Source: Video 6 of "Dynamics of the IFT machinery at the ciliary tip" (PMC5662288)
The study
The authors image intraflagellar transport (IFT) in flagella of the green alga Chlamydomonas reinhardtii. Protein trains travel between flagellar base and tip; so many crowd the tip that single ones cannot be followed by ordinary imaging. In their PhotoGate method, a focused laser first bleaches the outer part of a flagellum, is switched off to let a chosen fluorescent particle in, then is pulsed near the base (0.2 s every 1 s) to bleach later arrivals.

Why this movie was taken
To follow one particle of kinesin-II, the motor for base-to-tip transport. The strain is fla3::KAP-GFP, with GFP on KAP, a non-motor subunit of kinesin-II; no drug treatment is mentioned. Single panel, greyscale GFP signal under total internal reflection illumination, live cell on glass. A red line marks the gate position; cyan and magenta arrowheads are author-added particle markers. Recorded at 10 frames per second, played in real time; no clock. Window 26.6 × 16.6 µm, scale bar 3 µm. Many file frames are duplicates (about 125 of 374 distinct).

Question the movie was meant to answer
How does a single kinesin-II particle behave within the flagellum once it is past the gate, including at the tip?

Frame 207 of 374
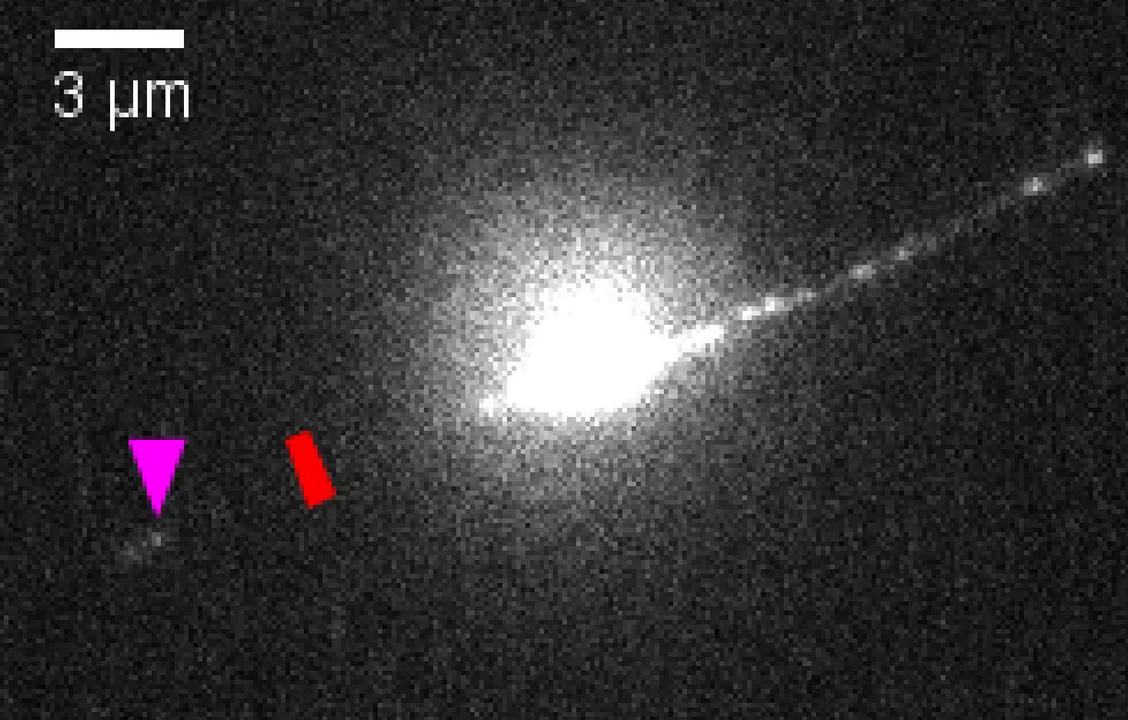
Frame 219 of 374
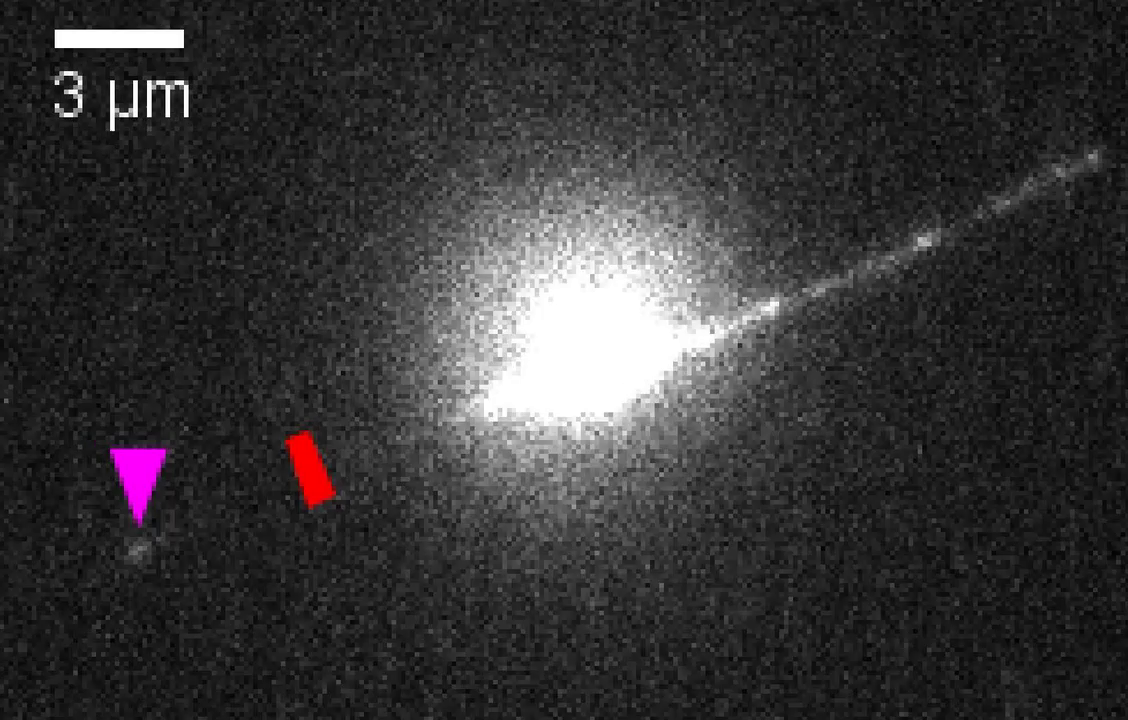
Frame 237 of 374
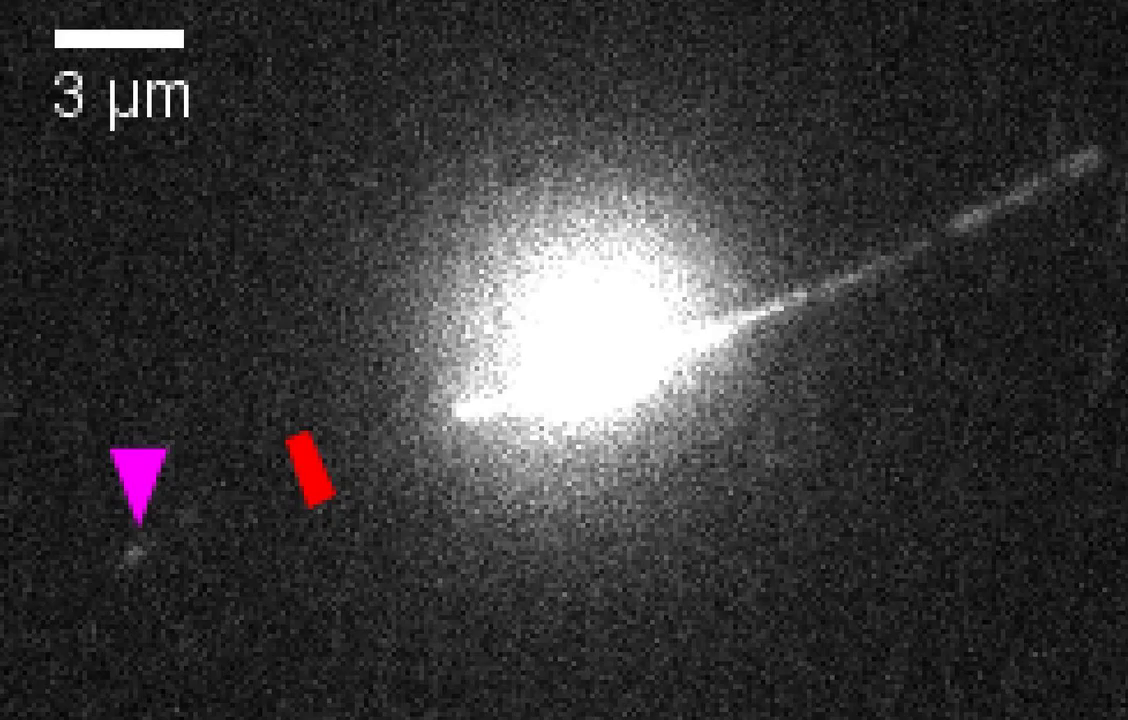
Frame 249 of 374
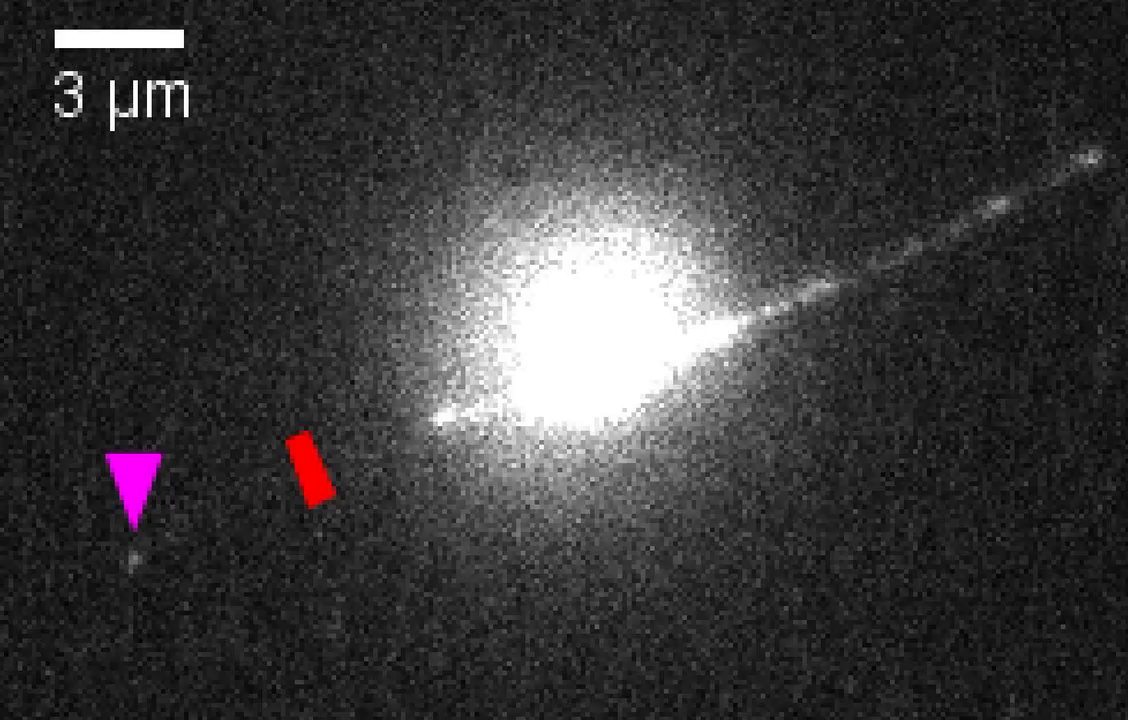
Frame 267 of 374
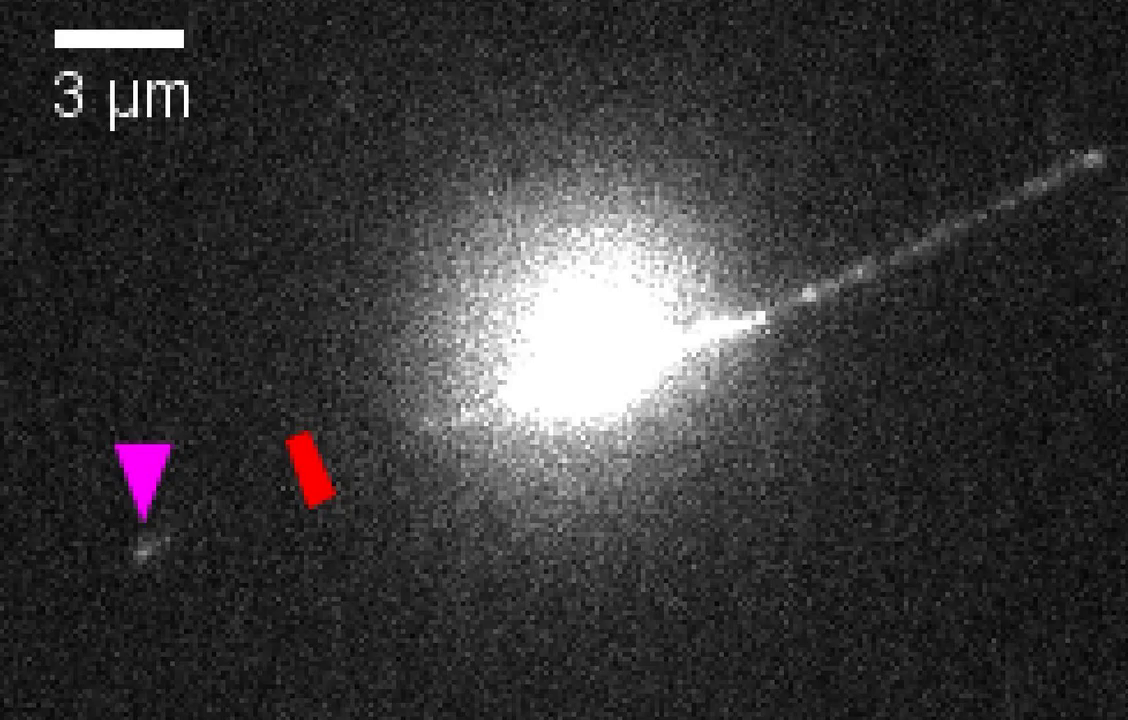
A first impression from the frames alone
One tip 'particle' behaves as several kinesin-II groups that leave at different times. Seen: at frame 207 the single arrested KAP-GFP spot resolves into two dim spots. At frame 348 the marked spot lies about 1.7 µm baseward while a second patch sits almost exactly at the original stopping point, and similar weak patches appear there around 300, 312 and 342-351. Inference: motors arriving together are not released together, and some stay held or rebind at the tip. Caveat: faint KAP-GFP reached the tip earlier and another spot merged with the marked particle en route, so the groups need not come from one train. Some weak patches are near background.

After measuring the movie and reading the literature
A second kinesin group near the ciliary tip
After a fluorescent group of kinesin motors reached the tip of an algal flagellum, one movie shows a second, fainter group that comes and goes, but similar faint groups were already drifting there before it arrived, so this movie cannot show that the group split.

What cannot be tested comes first. To say that motors arriving together left separately, one must know that the second spot came from the marked train. That needs a dark tip zone before arrival, or counting of single GFPs. The first condition fails here and the second is not possible in this compressed file.

Kinesin-II carries trains to the flagellar tip, lets go, and diffuses back. The first reader noticed that the single KAP-GFP spot in this movie sometimes looks like two. That is seen. The marked spot rests at the tip for about 1 s and moves off around frame 198. Two peaks at least 1 um apart occur in 12 of 54 later frames, or 6 of 54 with a threshold that no control line reached. At 300, 312, 342, 348 and 351 the faint peak is 0.1-0.4 um from the tip. A simulated single particle, diffusing and sticking to the tip, gives such frames 0.6-3.0% of the time. So more than one fluorescent KAP group is present in this flagellum. The split at frame 207 is visible but closer, 0.64 um, and less secure.

The origin of the second group is not established. Faint peaks separate from the marked train were in the outer flagellum in 25 of 35 frames before arrival, about as bright as the later ones. The tip patch is intermittent, and in 234-237 the fainter spot is the baseward one. That reads as a second group wandering and revisiting the tip, not motors held there; this is inference. Against it, the two fitted components at 201-210 are similarly bright, as a true split would give. Total signal rises from 34 to 41 at departure and does not show the expected bleaching, so it does not decide.

Video 7, the one other KAP-GFP gated movie, is clearer: tip signal falls in two steps, about 45 to 22 to 6, while the shaft brightens. Staggered release therefore does occur in one other recording.

The paper already reports this: 89% leave in one step, signal spreads in 30% of kymographs, returning particles are counted, a supplement marks two departures, and the model draws both cluster and individual release. It also shows a diffusing KAP pool rising towards the tip, which fits a pre-existing visitor. It does not mention that this movie, its Fig. 3f example of a single spot, contains a second group. That is a small caveat on one example. Searches found nothing nearer than the source.

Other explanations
1. True split of the marked group, with staggered release or rebinding (about 30%). For: similar brightness at 201-210; Video 7 shows staggered release. Against: independent KAP groups before arrival; intermittent late patch. Not excluded.
2. One particle smeared within a 0.1 s exposure (about 10% for the 201-210 frames; unlikely for the widely separated ones). Pure diffusion at 1.68 um2/s gives lobes at least 0.5 um apart in 1.75% of frames and at least 1.0 um in 0.4%. I then simulated one particle that also sticks to and leaves the tip, with real control noise added: peaks at least 1.0 um apart, one of any height >9, in 0.6-3.0% of frames, against 12 of 54 (22%) observed. Sticking raises the false rate, so a single isolated frame is not proof; the repeated frames are. The late spot's apparent D is 0.5-0.8 um2/s, below the paper's mean of 1.68; confinement and streaks may lower it.
3. Background noise: excluded by control lines.
4. Leak past the gate: no evidence.
5. Video artefact: duplicates removed, arrow pixels masked; 348 follows a flash but 300, 312, 342 and 351 do not.

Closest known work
PMC5662288 (source, opened) is nearest: it reports KAP groups breaking apart after departure, a minority returning as 2-4 particles, and draws both cluster and individual release. What is left as new is only that its single-spot example (Fig. 3f, Video 6) contains a second KAP group, probably pre-existing.
PMC5662283 (Insight, opened): kinesin-II rests about 2 s and diffuses back; nothing on splitting in the passages read.
PMC7652414 (opened, passages): kinesin-II return by diffusion in models; no splitting of single groups in the passages read.
PMC11043347 and PMC3679542: search results only.

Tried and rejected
Noise, by control lines (rejected). Single-particle blur, without and with tip binding (too rare, though binding raises it to as much as 3%). Gate leak (none). Total flux as a test of splitting (does not decide; rises 34 to 41 at departure and shows no bleaching decline). Two-Gaussian fit count (accepts streaks, so not used as a count). Bleaching-step counting not attempted: too dim after compression. The Video 7 off-axis control kymograph was contaminated by arrows and not used.

